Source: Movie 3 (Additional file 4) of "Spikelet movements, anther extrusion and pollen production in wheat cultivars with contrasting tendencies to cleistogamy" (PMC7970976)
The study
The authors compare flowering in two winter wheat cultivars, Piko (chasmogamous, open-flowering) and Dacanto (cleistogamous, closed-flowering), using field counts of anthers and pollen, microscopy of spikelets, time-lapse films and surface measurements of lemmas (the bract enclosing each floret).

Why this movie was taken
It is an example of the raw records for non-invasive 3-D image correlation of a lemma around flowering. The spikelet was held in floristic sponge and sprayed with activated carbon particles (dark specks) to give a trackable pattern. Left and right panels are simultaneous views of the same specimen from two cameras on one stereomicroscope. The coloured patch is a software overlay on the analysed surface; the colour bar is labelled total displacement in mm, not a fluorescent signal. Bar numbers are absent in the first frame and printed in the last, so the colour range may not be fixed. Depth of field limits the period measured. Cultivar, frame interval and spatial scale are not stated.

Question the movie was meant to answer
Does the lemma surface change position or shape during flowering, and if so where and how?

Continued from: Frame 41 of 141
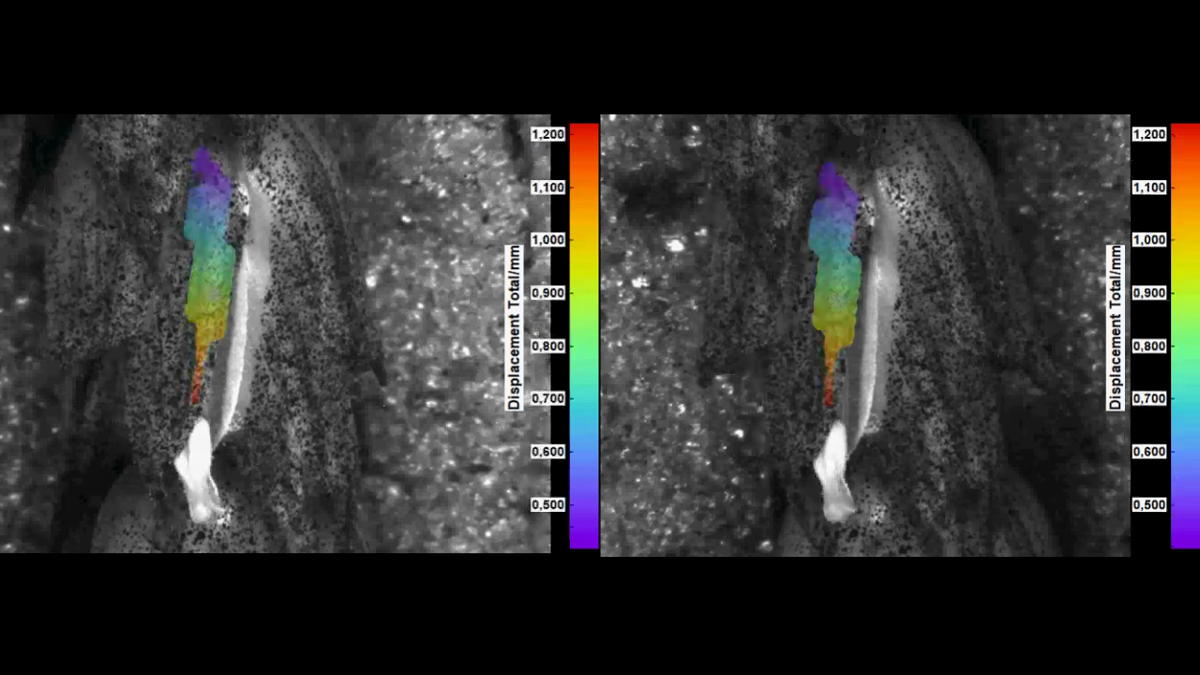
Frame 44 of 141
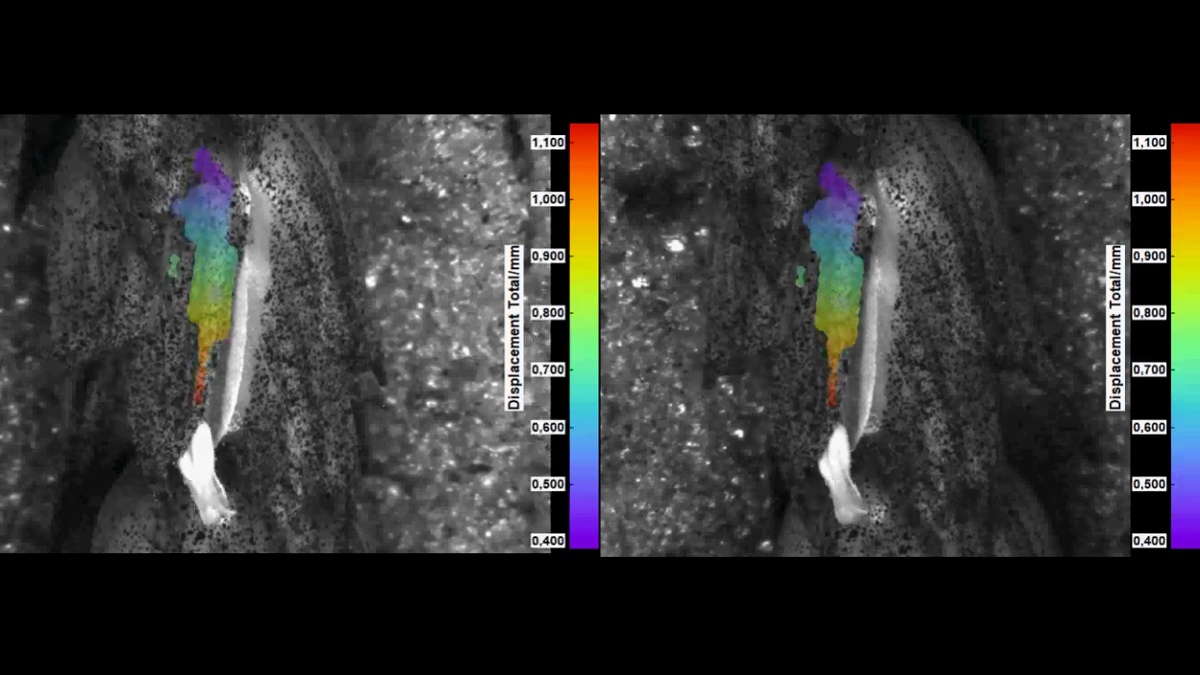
The floret closes by one more small step, and the lemma still turns as a stiff plate. Displacement falls from about 0.42 to 0.39 mm at the hinge-side end of the strip and from about 1.22 to 1.13 mm at the tip-side end. Both losses are about 7%, with little change in the strip's limits, as tilting about the same hinge predicts. Waning lodicule turgor remains the likely cause, but is hidden.

A small patch on the lemma's outer flank is tracked again and reads about 0.8 mm, close to the strip at the same level. The flank is therefore returning with the rest, with no sign of strong twisting or folding across the lemma.

The anther hardly advances, but it shifts toward the palea, its free end more than its upper end. With so little extension, pushing by the returning lemma now seems the more likely cause of this turn, though a bending filament could also contribute.

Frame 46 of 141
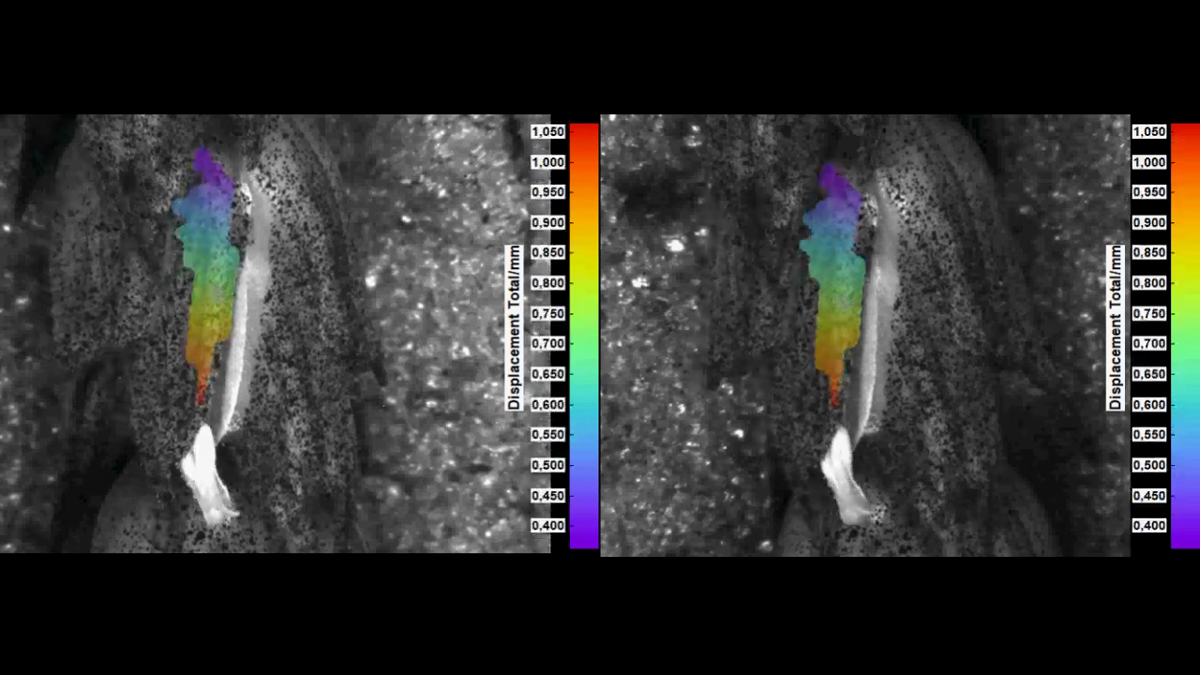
The floret is still closing, but this step is smaller than the last two, as if the lemma were relaxing toward rest rather than being snapped shut. Displacement at the tip-side end of the strip falls from about 1.13 to 1.06 mm, after losses of roughly 0.10 and 0.09 mm, and at the hinge-side end from about 0.39 to 0.36 mm. With the strip's limits unchanged, both ends lose about 6%, so the lemma keeps tilting as a stiff plate. Gradual loss of lodicule turgor with elastic recoil would give such a tapering return, though without the recording interval the slowing is tentative.

The anther no longer extends measurably; it only shifts very slightly toward the palea with the returning lemma. Filament elongation may therefore be pausing or ending, and no pollen release is recognisable.

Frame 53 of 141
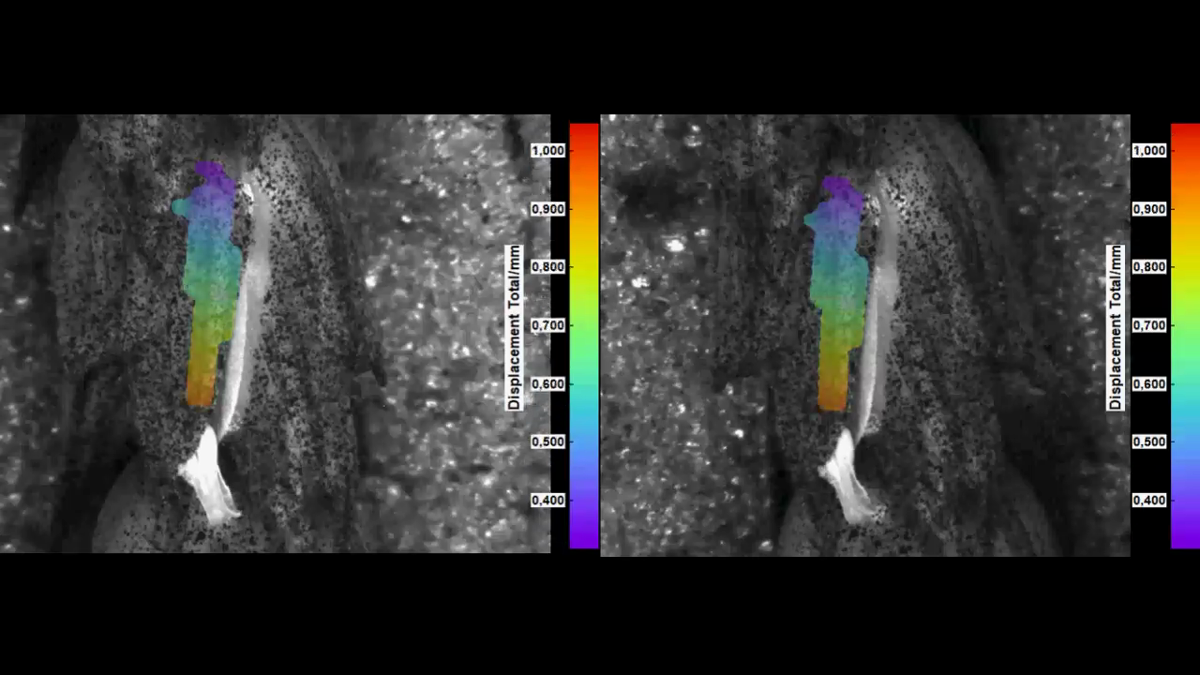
The floret is still closing, and the lemma's return keeps tapering like a slow relaxation. Displacement at the tip-side end of the strip falls from about 1.07 to 1.01, then 0.965, and finally roughly 0.93 mm. The hinge-side end falls from about 0.36 to 0.315 mm. Both lose about an eighth, so tilting as a stiff plate about one hinge still fits. The last colour range reaches about 1.05 mm, but the visible strip does not, so this is probably a stray tracked point rather than reopening. Progressively smaller steps would suit fading lodicule turgor, with elastic recoil weakening as the lemma nears its closed position, although the lodicules remain hidden.

The anther no longer advances. It shifts slightly toward the stationary palea as the lemma returns, supporting passive pushing and a halt in filament elongation. A side lobe looks a little more prominent, probably because the anther is turning; a pollen sac beginning to open cannot be excluded, but no pollen is recognisable.

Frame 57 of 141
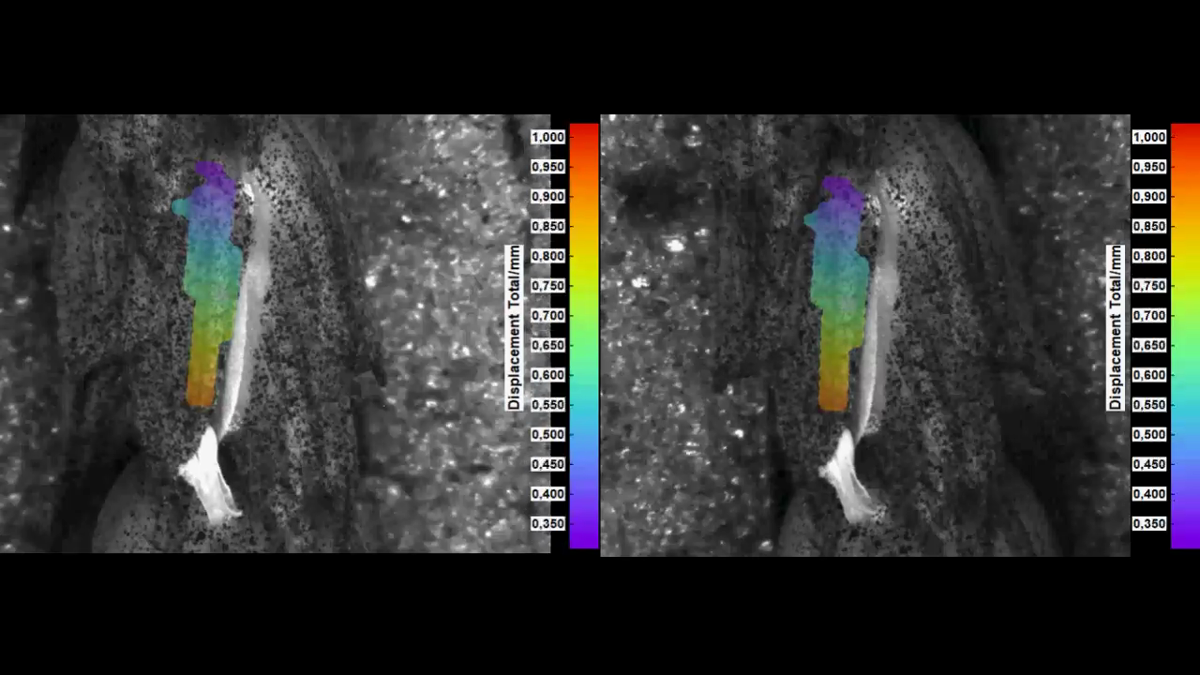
The floret is still closing, at a slower pace and well short of its starting position. The lemma makes one small return step: displacement at the hinge-side end of the strip slips from about 0.315 to 0.308 mm, and at the tip-side end from roughly 0.93 to 0.91 mm. The lemma loses about 2 to 3%, much like the step just before and about half of the 5% steps before that, so the relaxation has slowed but has not stopped, and the lemma keeps tilting as a stiff plate. The tip-side loss is read from a slightly rescaled colour range, so it is approximate.

Such slowing would fit lodicules that still hold some turgor and balance part of the lemma's weakening recoil. Alternatively, the anther or its hidden filament, lying between lemma and palea, could be propping the bracts apart. These frames cannot separate the two.

The anther neither advances nor turns detectably, which strengthens the case that filament elongation has halted. No pollen release is recognisable.

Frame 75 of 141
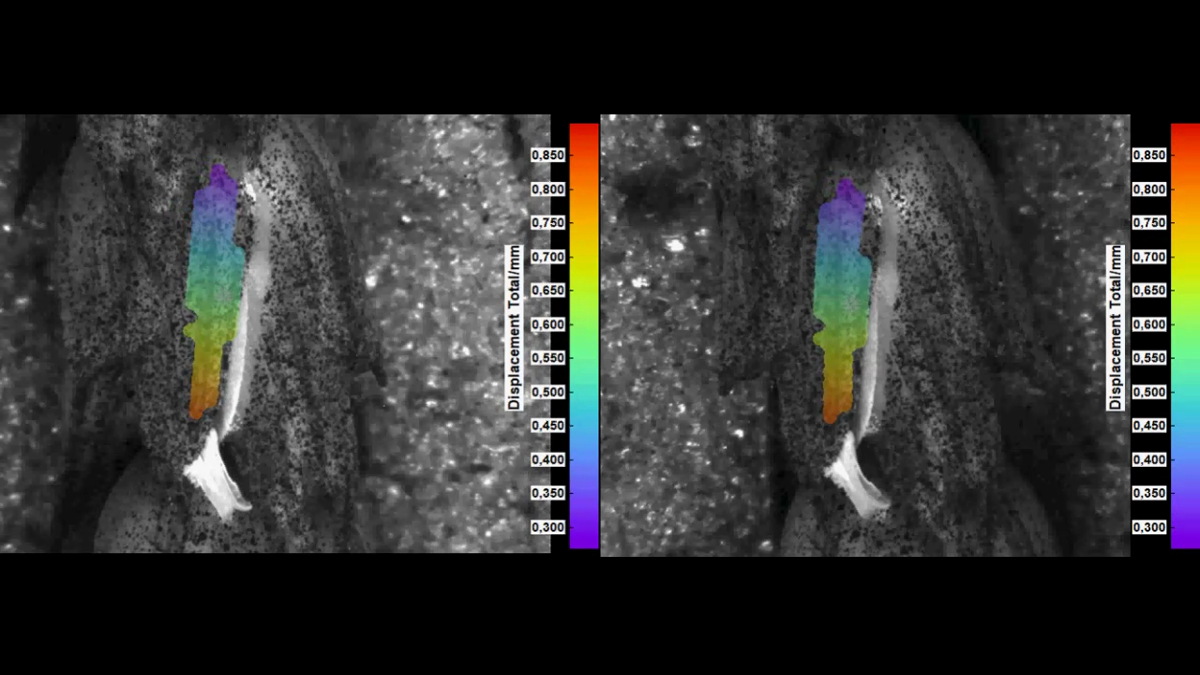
The floret is still closing, but only by a slow creep. Displacement at the hinge-side end of the strip falls from about 0.308 to 0.27 mm, and at the tip-side end from roughly 0.91 to 0.83 mm, even though tracking now reaches slightly nearer the tip. Allowing for that, both ends lose a little over a tenth, so the lemma is still tilting mainly as a stiff plate about one hinge. It took about seven frames to make a similar proportional return earlier and eighteen now, with the larger losses coming first. Lodicules slowly losing water, or viscoelastic recoil of the lemma, could each produce this tail.

The anther no longer extends. Its free end swings farther toward the palea and its side lobe narrows, probably because the returning lemma is turning it. Slight curling as the anther wall dries would look similar. No shed pollen is recognisable, so dehiscence remains unproven.

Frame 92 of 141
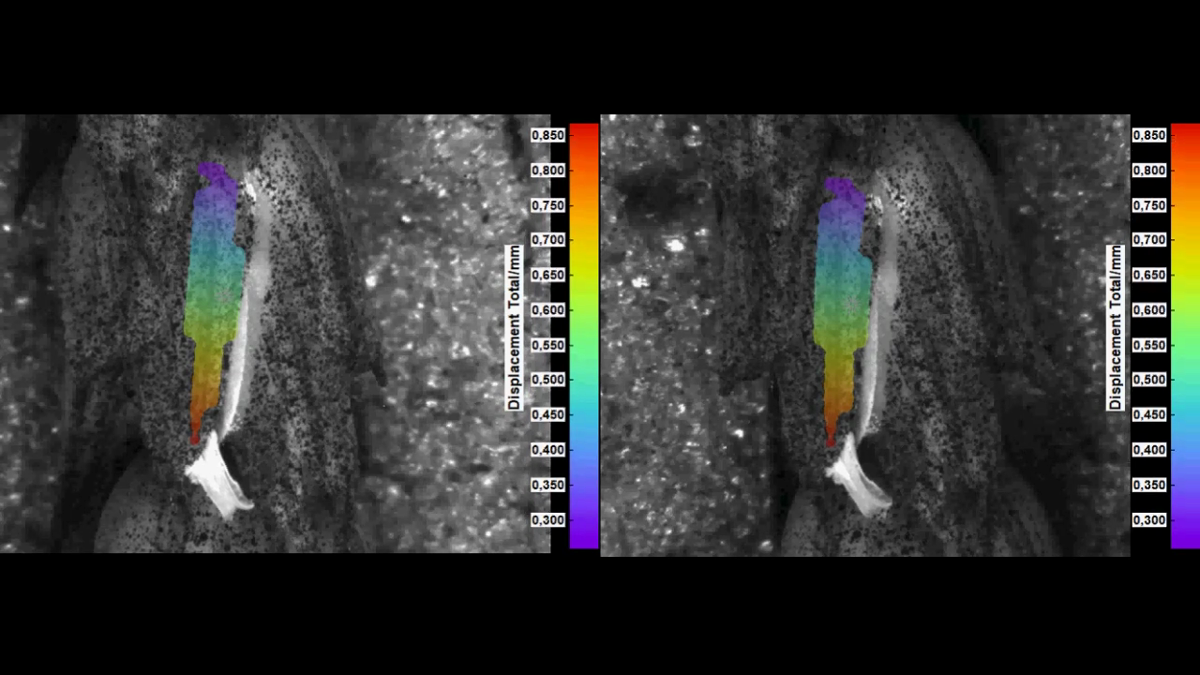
The floret's closing is fading toward a standstill with the lemma still held partly open. Displacement at the hinge-side end of the strip slips from about 0.27 to 0.26 mm, and at the previous tip-side limit from about 0.83 to 0.80 mm. Both ends lose only 3 to 4%, against about a tenth over the previous, similar number of frames, through small same-direction steps, so this is residual creep of a stiff lemma about one hinge. The strip's new maximum, near 0.86 mm, is not reopening: more of the lemma toward the tip is tracked again.

Since the hinge-side displacement is still a little under half its peak, the lemma is settling well away from its starting position. Lodicules that keep some turgor, incomplete viscoelastic recoil, or the anther and hidden filament wedged against the palea could each hold it there.

The anther barely shifts toward the palea and does not extend, consistent with finished filament elongation. No shed pollen is recognisable.

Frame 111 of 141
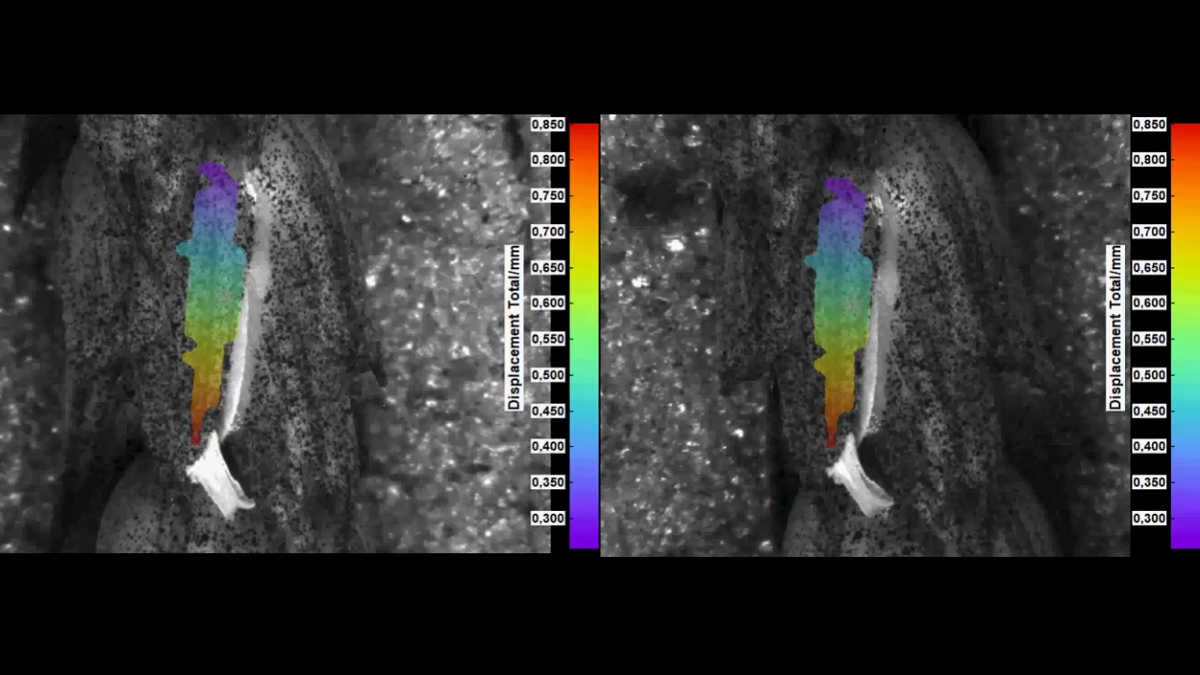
The floret is now almost at rest, its lemma still partly open. The remaining return is a very slow drift: the tip-side maximum slips from about 0.865 to 0.85 mm through small steps in one direction, with no visible change in the strip's limits at that end. The hinge-side end stays near 0.26 mm; the 4 µm or so expected there from a stiff tilt would be hard to read from this scale, so slight unbending nearer the tip cannot be excluded.

Two small areas on the lemma's outer flank become trackable again and match the strip at their own levels, so the lemma still shows no obvious twist across its width.

The anther neither extends nor turns detectably, and no shed pollen is recognisable. With lemma and anther both nearly still, the floret seems close to a mechanical balance, probably between weak elastic recoil and whatever holds the gap: residual lodicule turgor, the trapped anther and filament, or a lasting set in the lemma's hinge. Only slow water loss or viscoelastic creep need explain the residual drift.

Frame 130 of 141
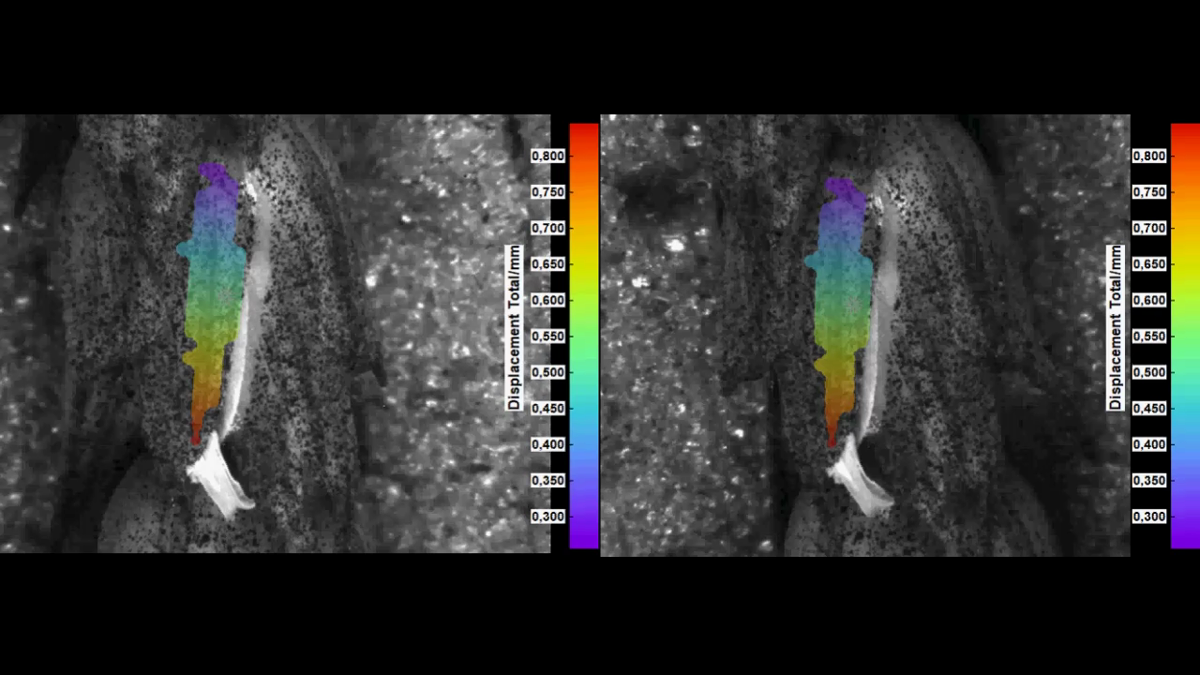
The floret has essentially reached rest, its lemma parked partly open. The tip-side maximum falls from about 0.85 mm to roughly 0.84 mm, then regains perhaps 2 to 3 µm, leaving a net loss of about 0.5%. The hinge-side end stays near 0.255 mm. The upturn is within likely tracking noise and is not evidence of reopening, but it ends the consistent one-way drift seen earlier. Closing has therefore become too slow to separate from measurement error.

The anther stays in the narrow gap beside the palea without extending or turning, and no shed pollen is recognisable. A floret still swelling or losing support quickly should keep moving, so the forces on the lemma are probably nearly balanced. Residual lodicule turgor, the anther and its hidden filament acting as a wedge, or incomplete recoil of the hinge all remain possible; stillness alone cannot choose among them.

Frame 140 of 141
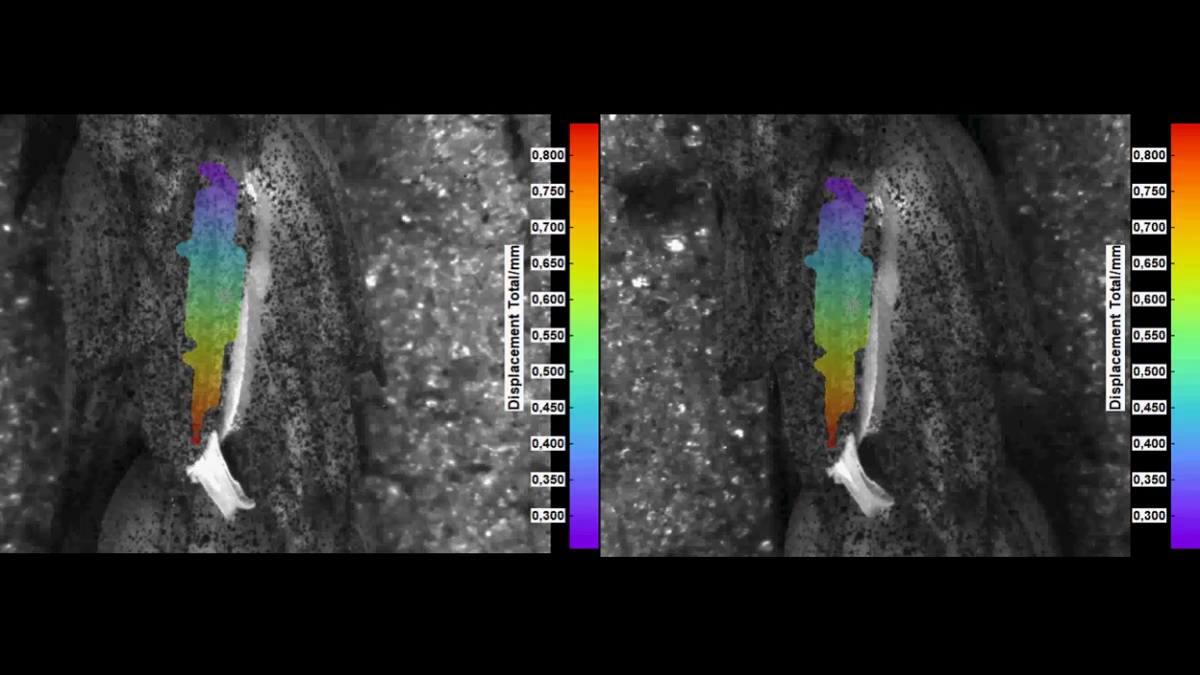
The floret stays at rest, its lemma still held partly open and its anther extruded but no longer moving. Lemma displacement remains near 0.255 mm at the hinge-side end and 0.84 mm at the tip-side end, wavering by only a micrometre or two in both directions. This supports reading the last small upturn as measurement noise. A flank patch that briefly drops out and returns is a tracking loss, not folding.

The movie thus shows a rapid outward tilt, a slower partial return of a little over half at the hinge-side end, and then a plateau. The near-linear gradient along the lemma argues that it changed position mainly by stiff rotation; slight bending, especially outside the tracked strip, cannot be excluded. Residual lodicule turgor, a lasting set in the hinge, or the anther and hidden filament wedged against the palea could each hold the gap. Pollen release remains unseen, and the recording does not reveal whether the floret closes fully later.

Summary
A wheat floret opens when its lemma tilts away from the palea, typically because swelling lodicules push at the lemma base; filaments then lift the anthers out. In wheat this first opening usually lasts 8 to 30 minutes (PMC5853862). The lodicules and filament stay hidden here. Times are frame numbers, because the interval is not stated; each record is held for two or three frames.

The lemma stays within about 0.01 mm of its start until just before frame 15. It then swings out abruptly to 0.35–1.0 mm along the tracked strip, reaching about 0.59–1.36 mm by frame 20 and peaking near 1.39 mm at frames 22–25. A shorter bract on its outer flank, probably a glume, is carried outward with it. One anther emerges at frame 25 and advances clearly to about frame 41, while the lemma is already returning. The return slows from frame 46, creeps through frames 57–111, and levels off near 0.255–0.84 mm by frames 130–140. The floret ends partly open, with its anther outside and no recognisable pollen release. Waning lodicule turgor and elastic recoil probably drive the return.

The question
The movie answers the position part clearly and the shape part only partly. The lemma changes position: it tilts outward between frames 13 and 22, then returns a little over halfway, about 58% at mid-strip, by frame 140. Displacement always grows from the hinge-side end to the tip-side end (frames 20, 41, 75, 140). It departs from a straight line by only about 1 to 2%, with a zero point that stays beyond the hinge-side end, so the lemma moves mainly as a stiff plate. Recovered flank patches (frames 44, 111) show no obvious twist. Slight bending is not excluded: total displacement is not curvature or strain, the tip side was lost at widest opening, and the hinge was not tracked.

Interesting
1. The lemma opens in a sudden jump but closes slowly: three records take it to 98% of its peak, whereas roughly twenty are needed to bring it just over halfway back. Overlapping bract margins may act as a latch while lodicule force builds. I am moderately sure of the asymmetry, less of the latch, since a recording gap or disturbance could mimic it. Test: film at known, faster intervals, and trim the margins beforehand.

2. The anther keeps emerging while the lemma closes, so the filament probably has its own motor, timed after opening. The overlap is clear; the cause is likely but hidden. Test: track filament length through a window cut in the lemma, with and without the lodicules.

3. The lemma stops while still partly open, with the anther beside the palea, and the flanking bract also returns only part of the way. Residual turgor, a lasting set in the hinge or a wedged anther could hold the gap. The plateau is clear, its cause uncertain. Test: remove the anther at the plateau and watch for further closing, then image lodicule volume by micro-CT.

